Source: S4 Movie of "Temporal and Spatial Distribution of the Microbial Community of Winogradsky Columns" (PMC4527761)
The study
The authors fill clear containers with pond sediment (Sunset Lake, New York), keep them in light, and use 16S rRNA gene sequencing and photography to follow the mixed microbial community over time.

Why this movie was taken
It follows visible growth at the sediment surface against the clear wall. It is a zoom on the bottom-center of a thin flat acrylic panel (12 x 24 inches, 0.25 inch gap), at room temperature under fluorescent lamps. Sediment enriched with leaf litter, calcium sulfate and carbonate was poured first, then unenriched sediment, which pushed the enriched part to the right and top. Ordinary colour photographs, no stain or marker: green pigmented growth is likely Cyanobacteria; the paper links orange to iron oxides and darkening of enriched sediment to sulfide. One image every 24 h, covering 48 days (camera dates 2012/09/14 to 2012/11/01; not true calendar dates); frames are repeated in the file. The panel leaked water at about the start and was clamped. No scale bar.

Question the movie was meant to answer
How does the visible pigmented growth change over time, where, and in what spatial pattern?

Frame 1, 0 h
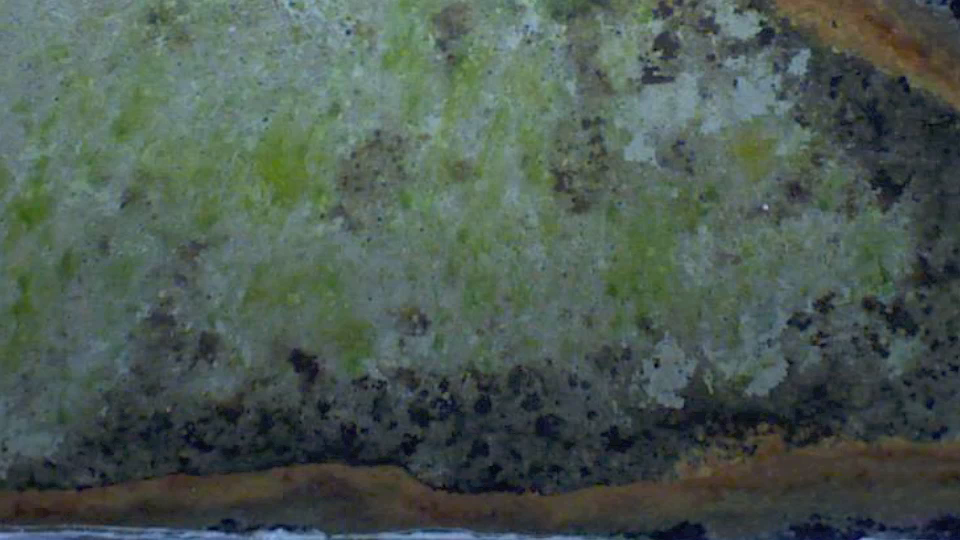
A Winogradsky panel is a self-sorting microbial ecosystem in pond sediment. In such systems generally, phototrophs at the lit wall fix carbon, and cyanobacteria release oxygen as they do so. Heterotrophs in the dark mud behind use up oxygen as they break down organic matter, here leaf litter, and sulfate reducers then respire the added sulfate to sulfide, which precipitates iron as black iron sulfide. Where oxygen gets in, ferrous iron oxidizes to rusty oxides. The thin gap holds these opposed chemistries millimetres to centimetres apart, and the daily photographs test where pigmented growth expands or retreats.

The community is already established when the movie opens. Phototrophs, probably cyanobacteria, grow as diffuse, unevenly dense green patches over the pale central sediment, so colonization is patchy rather than a closed mat. Around them, toward the base and the right flank, the sediment is dark with black clusters, consistent with sulfide-rich, reduced mud. Sharp orange bands at the base and upper right suggest iron oxides. The whole-panel record of the same study shows them as parts of one line along the seam between the enriched and unenriched sediments, formed weeks before the leak; iron leaving the enriched mud is probably oxidized there, and leaked-in air did not start it. The jagged pale patches carry little green and could be bare sediment, mineral or colourless microbial film.

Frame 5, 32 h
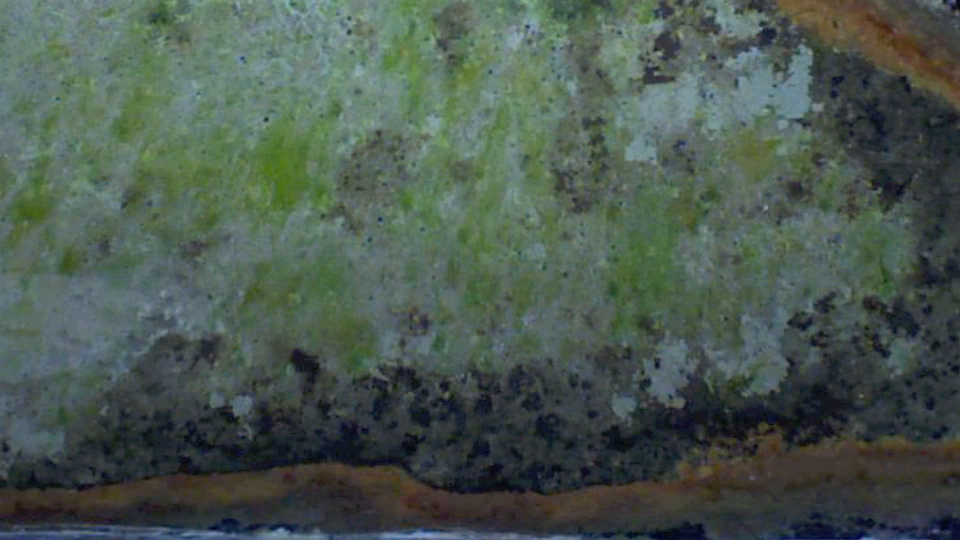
The phototrophs mostly hold their ground: the dense green patches in the central sediment keep their positions and outlines, with no clear advance. The exception is the left flank, where a broad area with sparse green growth becomes pale and veiled in a single step between daily photographs. In the whole-panel record that is the same step in which clamps go on to stop the leak, and the veil lies just above them. A later step sharpens its border with the dark mud, enlarges the pale area beside the upper-right orange band, and adds to the small pale spots within the black sediment.

Such abrupt, sharp-edged changes are hard to explain by cells dying or bleaching. More probably, water loss and clamping shift the wall against the sediment, leaving a gap or water film that hides or removes the wall-hugging film. Colourless sulfur-oxidizing bacteria, which elsewhere form whitish films where oxygen meets sulfide, are an alternative, but these images cannot identify them. The dark basal zone and orange bands barely move, so the inferred reduced and oxidized zones look stable so far.

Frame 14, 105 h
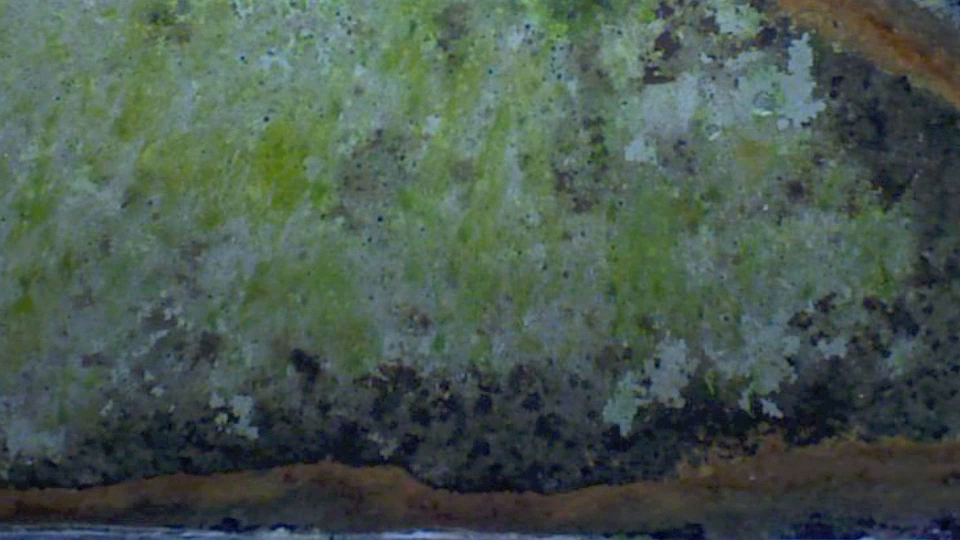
The phototrophs on the left flank were apparently hidden rather than lost. Between about 49 and 57 h the pale veil clears in one step, and green patches show where it had lain. Regrowth so broad within one photographic interval is unlikely, so the veil was probably a physical effect such as condensation or a shifting water film at the wall. This weakens my earlier suggestions that the film had been removed there or covered by sulfur oxidizers. Elsewhere the green patches keep their places, with at most slight infilling.

The dark sediment changes more lastingly. Pale, angular patches spread stepwise into it near the base on both sides. Gas from fermentation or drainage may be lifting black mud off the wall, though local sulfide oxidation could also lighten it. Inside the pale area near the upper-right orange band, faint curved outlines and a green tinge appear from about 81 h, possibly a water or bubble edge, or phototrophs starting to colonize. The orange bands hold steady.

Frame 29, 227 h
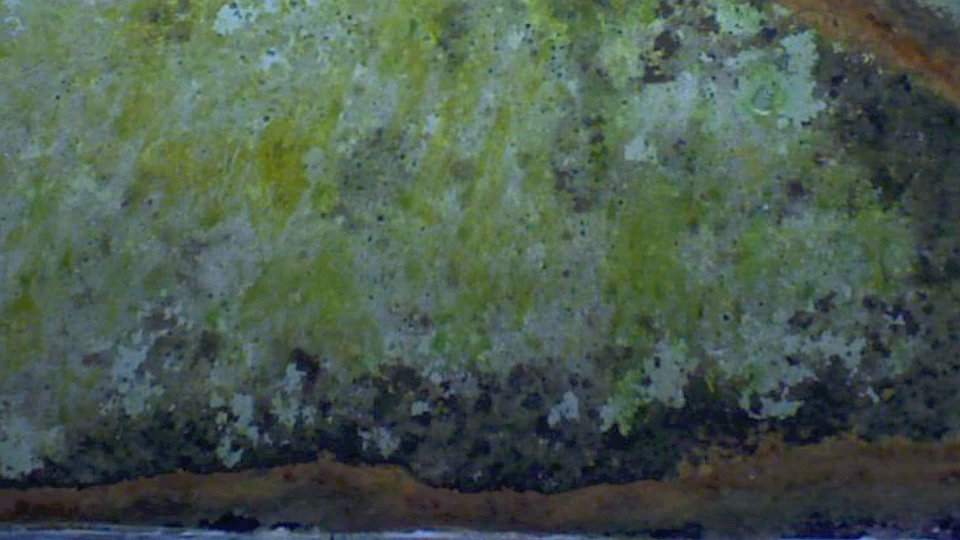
The phototrophs are thickening across the central sediment and probably colonizing ground that had been bare. Green cover becomes denser inside its existing outlines, most strongly at right-centre and along the upper edge, so established patches fill in rather than advance. The pale area beside the upper-right orange band gains a green tint around a persistent curved outline with a bright rim, probably a trapped gas bubble, and the ring around it becomes distinctly green. A pale patch above the base, just right of centre, also greens by 227 h. This gradual pigment gain in fixed positions fits cells growing on wall or sediment around the bubble.

The pale patches keep spreading through the black basal mud, enlarging on the left from about 130 h and appearing as new angular islands by 187 to 227 h. Whether sulfide oxidation or loss of wall contact clears the mud remains open, but either could give phototrophs new lit surface.

The densest cover on the left-centre shifts from green toward yellow-olive. Those cells may be losing chlorophyll or phycobilins under nutrient or light stress, leaving carotenoids, or the community may be changing. The orange bands barely move.

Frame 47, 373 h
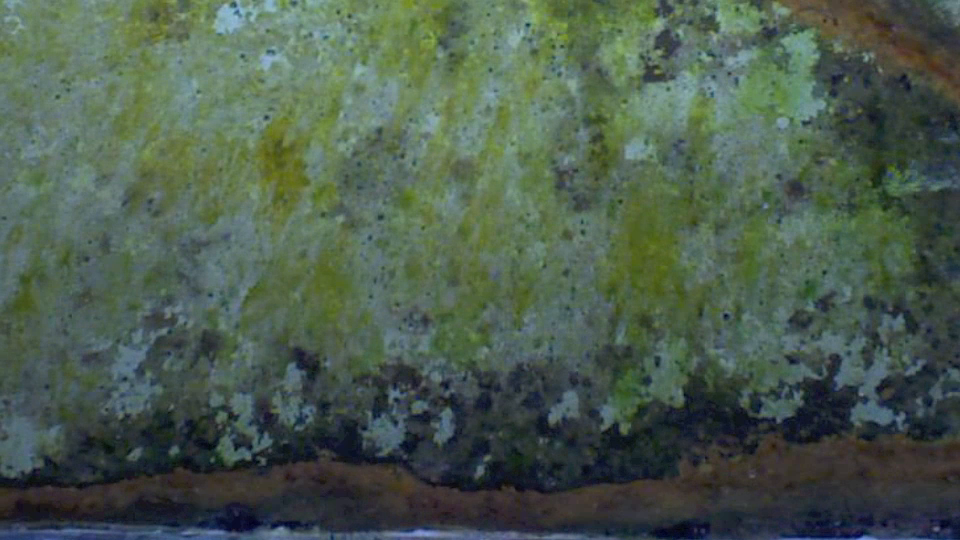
The phototrophs are filling newly available surface while their oldest, densest patches change pigment. In the pale area beside the upper-right orange band, the green ring loses definition by about 300 to 325 h as its surroundings green, so cells have probably spread from the ring across the whole patch. This supports growth over a passing bubble edge.

The black mud keeps retreating from view. At the lower right, separate pale islands enlarge and partly merge from 251 h onward, and others open near the base. On the right flank, a pale streak appears by 300 h and lengthens outward through the dark sediment, with green at its inner end. Its narrow, directional growth suggests a gas or water channel more than a spreading colony, though sulfide oxidation along it is possible.

The left-centre patch deepens to amber, and the right-centre patch now turns olive too. Nutrient-stressed cyanobacteria elsewhere degrade phycobilisomes, but diatom succession or iron oxide deposited around oxygen-producing cells could look similar. The orange bands remain stable.

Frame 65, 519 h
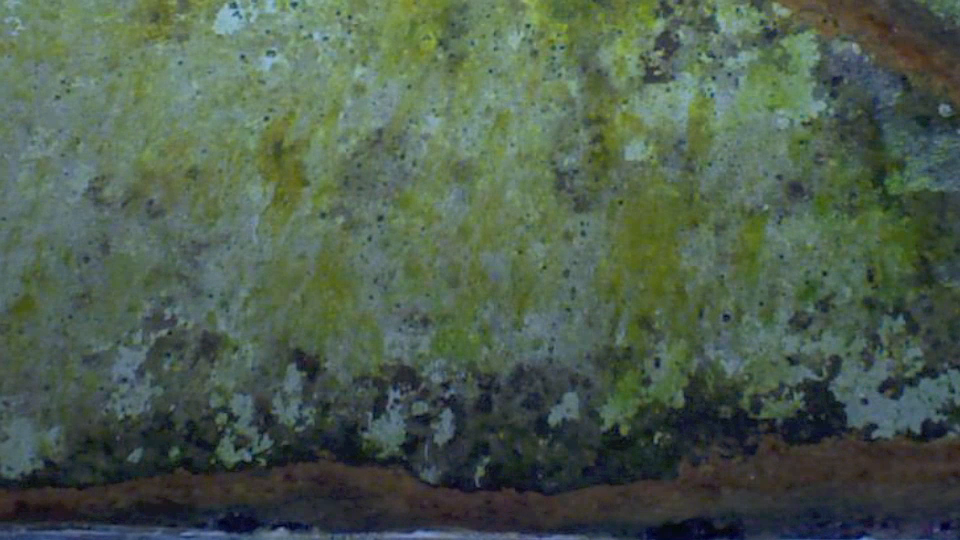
The phototrophs are thickening fastest on the right flank, while the oldest dense patch thins. Green cover beside the dark mud gains density steadily throughout, and a patch just right of centre turns yellow-olive, following the course the older patches took. That repeat suggests the pigment shift comes with local crowding or age. The left-centre amber patch instead loses pigment, day by day from the start of the interval, and the left flank begins to pale too; the cells may be dying, being grazed or gliding away, and a persistent iron deposit alone would explain this less well. The large right-centre olive patch still holds its density.

The black mud recedes in bursts. The lower-right islands fuse into one broad pale patch mainly by 446 h, then slow. The right-flank streak meanwhile widens upward from a nearly flat lower edge, so a narrow channel no longer fits well, and by about 470 h a second hazy pale area opens above it, just beneath the upper-right orange band. Trapped gas pockets or sediment separation are more likely, although sulfide oxidation remains possible. Green persists at the streak's inner end, but the fused patch is still mostly pale, so colonization probably lags behind exposure.

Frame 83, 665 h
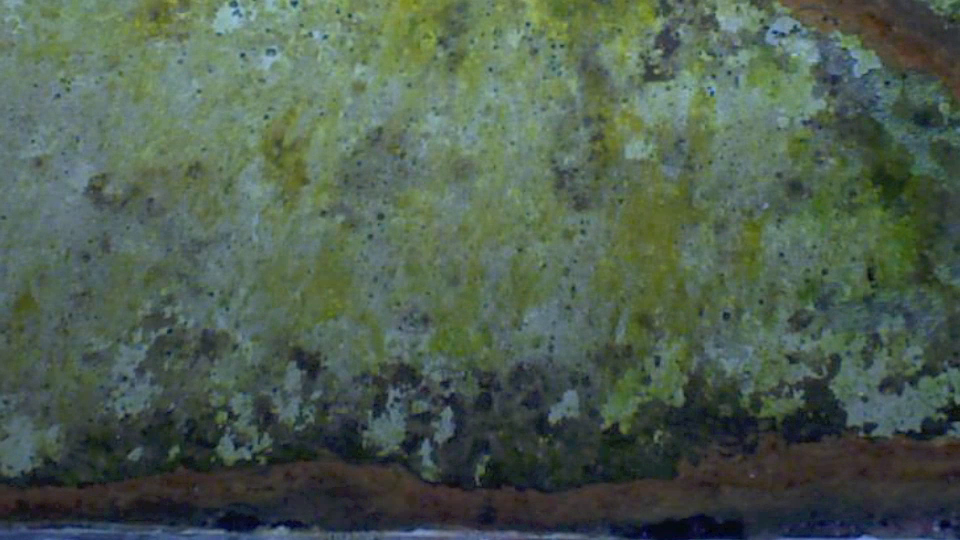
The right-flank pale area behaves like a mobile gas or water pocket rather than a sulfide-oxidizing front. Between 544 and 568 h its flat lower part and bright green inner end vanish in one step, leaving dark green-black sediment. Sharper pale islands then open along the orange band, most clearly by 641 h, above the hazy ground already there. Another hazy pale area appears lower on the flank from about 592 h and enlarges. Rising gas letting wet mud settle back against the wall would fit. The inner-end phototrophs probably were not killed at once; they may persist against the darker backing.

The lower-right fused patch, still mostly pale at 519 h, is clearly greener by 665 h, and several basal islands on the left gain yellow-green. This supports delayed colonization of exposed surface. Phototrophs at the outer edge of the right flank also become slightly denser.

The decline of the older cover continues at a steady pace. The amber patch loses about a quarter of its remaining pigment signal, the right-centre olive patch now thins as well, and the left flank fades further. Loss began on the left and reaches the centre later, so it may be spreading, or the older patches may simply exhaust their nutrients first. The upper edge of the basal orange band holds, but black mud has thickened beneath it just right of centre, perhaps as sulfide reduces the oxide from below.

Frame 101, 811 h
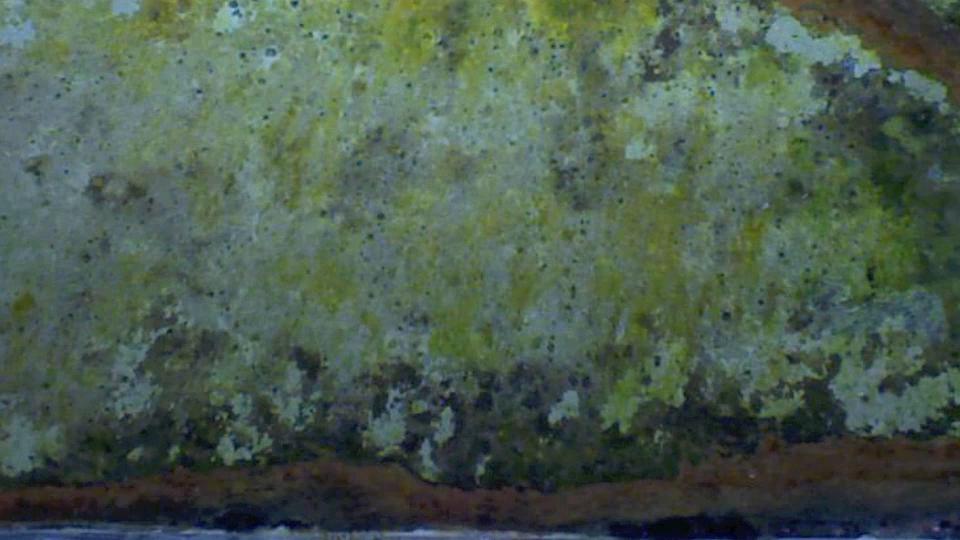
The older phototroph patches keep losing pigment while the right flank reorganizes. The left-centre amber patch breaks into streaks and fades at the same steady rate as before, the right-centre olive patch becomes more mottled, and the left flank is now largely grey. Such slow, uninterrupted loss, most advanced on the left, could come from cell death, grazing, migration or a spreading lytic agent, and much of the amber pigment was probably cellular rather than a permanent iron deposit.

On the upper right flank, the hazy pale ground largely disappears by 714 h, leaving dark green-black sediment, as if wet mud had settled back against the wall. A yellow-green patch emerges there from 738 h and holds its shape, probably phototrophs growing or being re-exposed. Pale islands along the orange band fuse into a nearly continuous rim by 787 to 811 h; drainage, gas or sulfur oxidizers could produce it. New pale patches also open at the upper left.

The lower-right fused patch keeps its outline and gains a little more green, so phototrophs are still colonizing it slowly. The upper edge of the basal orange band stays put while the black mud beneath it thickens further just right of centre.

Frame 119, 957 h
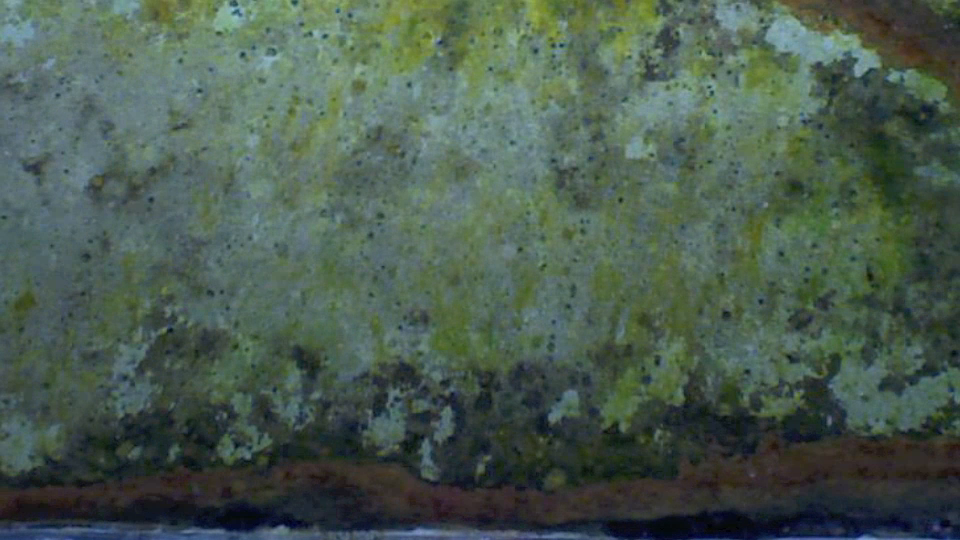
The older phototroph cover keeps thinning across the central sediment while the right flank stays greener. The remaining left-centre amber and right-centre olive fade gradually, and the left flank grows greyer with more dark mottling. The left has lost its cover first, the left-centre next and the right-centre last. That left-to-right order fits a clearing that spreads, as lysis or grazing might, although nutrient exhaustion or cells gliding off the wall could follow the same order.

On the lower right flank, the hazy pale area breaks up by 836 h and is nearly gone by 860 h, leaving dark green-grey sediment; a smaller pale patch then re-forms there from 884 h. Such a rapid reversal again favours shifting gas or water over growth or death of a microbial film. The yellow-green patch above it dims from about 860 h, so my idea that it marked new growth is weakened; cells may have been briefly exposed, then covered.

Along the upper-right orange band, the outer end of the pale rim turns gradually yellow-green through the interval, and the fused lower-right patch greens further, both probably delayed phototroph colonization of exposed surface. A faint green tinge also returns just above the basal mud at left-centre by about 910 h. Black mud now thickens beneath the left part of the basal orange band too, while the band's upper edge holds.

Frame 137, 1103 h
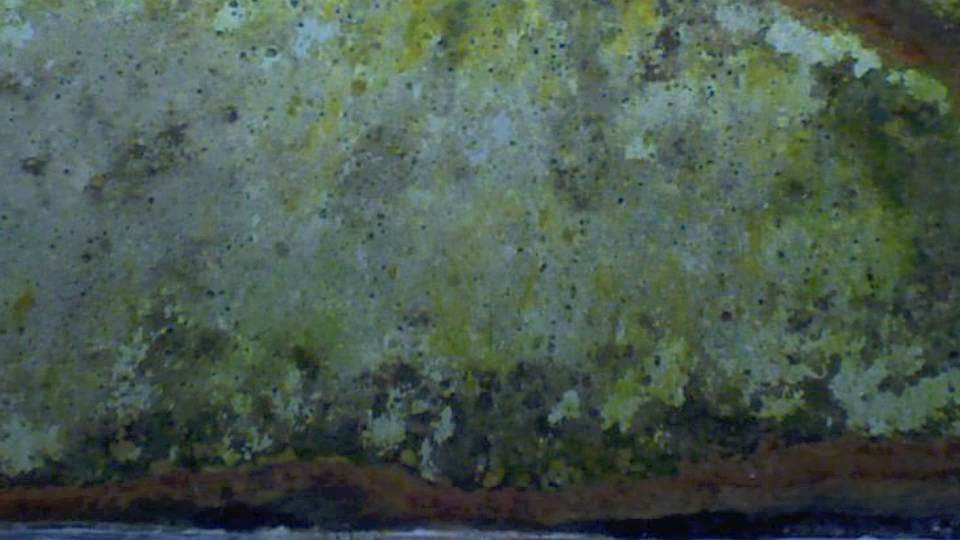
The phototroph community is turning over locally: older cover keeps fading while new pigment appears lower down. On the left flank, olive and yellow-green patches lose colour gradually, and dark mottling fills in around a small orange speck day by day, most clearly from about 1006 to 1079 h. Such slow, local darkening fits decaying biomass feeding sulfide production and iron sulfide formation, but grazing or gliding could equally thin the film and expose darker mud.

Just above the basal dark sediment at left-centre, the diffuse green area strengthens, fastest after about 1014 h. This is probably phototroph growth, perhaps using nutrients released from below, so decline is not uniform. Rounded yellow-olive clumps also become more distinct in the dark mud along the basal orange band, probably small colonies.

New pale patches open in the upper left-centre and centre, where film loss or detachment from the wall are both possible. The fused lower-right patch keeps its outline. The orange bands keep their upper edges, but black mud continues to thicken beneath the basal one, which suggests that its oxides are being reduced or covered from the enriched side.

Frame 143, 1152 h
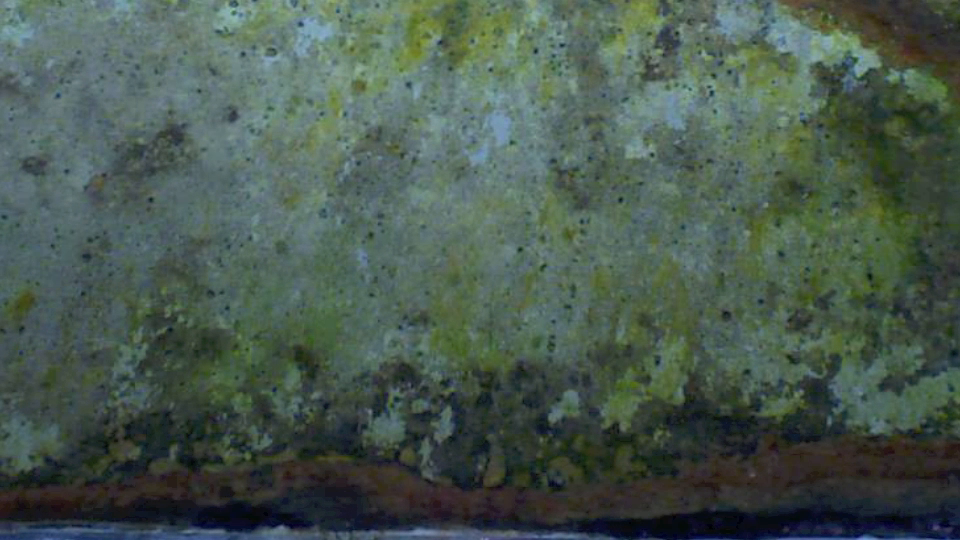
The phototroph cover is now changing mainly by small losses of film while the broad pattern holds. The pale patch in the upper centre grows and gains a lower lobe, and by 1152 h new pale, sharp-edged patches have opened in the upper right-centre and along the inner edge of the upper-right pale rim. Their quick appearance fits film peeling from the wall or gas collecting behind it better than gradual cell death, though grazing or a colourless microbial film remains possible.

On the left flank, dark mottling around the orange speck becomes slightly more continuous, consistent with the slow local sulfide formation I suggested, though exposed darker mud would look similar. The green area above the basal mud persists without clear expansion, so its growth has probably slowed. The rounded clumps along the basal orange band become plainer. The right flank stays greenest. The orange bands keep their upper edges, so the inferred oxidized margin outlasts the turnover of the phototroph film, although the basal one is still losing ground to black mud beneath it.

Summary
This Winogradsky panel probably runs on coupled microbial metabolisms: phototrophs fix carbon at the lit wall, while decomposers and sulfate reducers keep the mud behind them dark and reduced. At 0 h, patchy green growth, probably cyanobacteria, already covered the central sediment. It thickened until about 300 h at centre and left-centre and until 450 to 500 h at right-centre, and phototrophs appeared to colonize pale ground near the upper-right orange band by about 325 h. The left-centre patch turned from green to amber between about 100 and 380 h, then lost pigment steadily from about 350 h to the end; the right-centre olive patch followed from about 500 h. The right flank thickened from about 200 to 550 h and stayed greenest, and a green area above the left-centre basal mud strengthened from about 900 h, fastest after 1014 h.

Pale islands spread through black mud mainly between 105 and 454 h, and the fused lower-right one then greened slowly. Sudden, reversible pale areas probably reflect gas, water or wall contact; the first appeared as the leaking panel was clamped. The orange bands, formed along the seam between the two sediments before the leak, kept their upper edges, but black mud thickened beneath the basal one.

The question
Pigmented growth rises, changes colour, then declines and shifts location. It does not advance as a single front: existing patches fill in, and exposed pale surfaces gain pigment later and unevenly. The decline does have a direction. Pigment falls to half its peak first at mid-left flank (about 440 to 510 h), then in the left-centre amber patch (about 690 h) and the right-centre olive patch (about 880 h), spreading upward and to the right, while the right flank keeps its cover and new green appears low at left-centre.

The movie answers the question partly. Timing and pattern are clear, but colour cannot identify organisms or separate growth from altered exposure at the wall, lighting drift affects fine comparisons, and one panel shows no reproducibility.

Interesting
First, the loss of phototroph cover sweeps in from the left, and the overlapping view of the same panel shows a clearing that expands outward from near there. Phage, predatory bacteria or grazers could spread this way; nutrient exhaustion, sulfide or self-lysis are alternatives, and a mat-forming cyanobacterium is known to lyse in dark, anoxic conditions without evidence of viruses or predators [PMC10689466]. The green-to-amber shift before fading could be loss of phycobilisomes, which nitrogen-starved cyanobacteria degrade [PMC6722726], or succession to diatoms. I am confident of the order, not the cause. Sampling across the clearing edge for microscopy, viral counts and 16S/18S sequencing, with local nutrient addition, would test it.

Second, black sediment thickens beneath the basal orange band, first just right of centre from about 400 h and then on the left from about 800 h, while the band's upper edge stays put. Iron oxide may be reduced from the enriched side by iron reducers or sulfide; bacteria that oxidize sulfide with iron oxide are known [PMC12545173]. I am moderately sure of the thickening, less of the chemistry. Oxygen and sulfide microsensors, iron speciation and a molybdate-inhibited panel would help.

Third, rounded yellow-olive clumps line the top of that band by 1152 h. They could be algal or cyanobacterial colonies, or anoxygenic phototrophs using sulfide or ferrous iron. I am fairly sure they are new, unsure they are colonies. Microsampling for bacteriochlorophyll and sequencing, plus shading part of the band, would distinguish these.

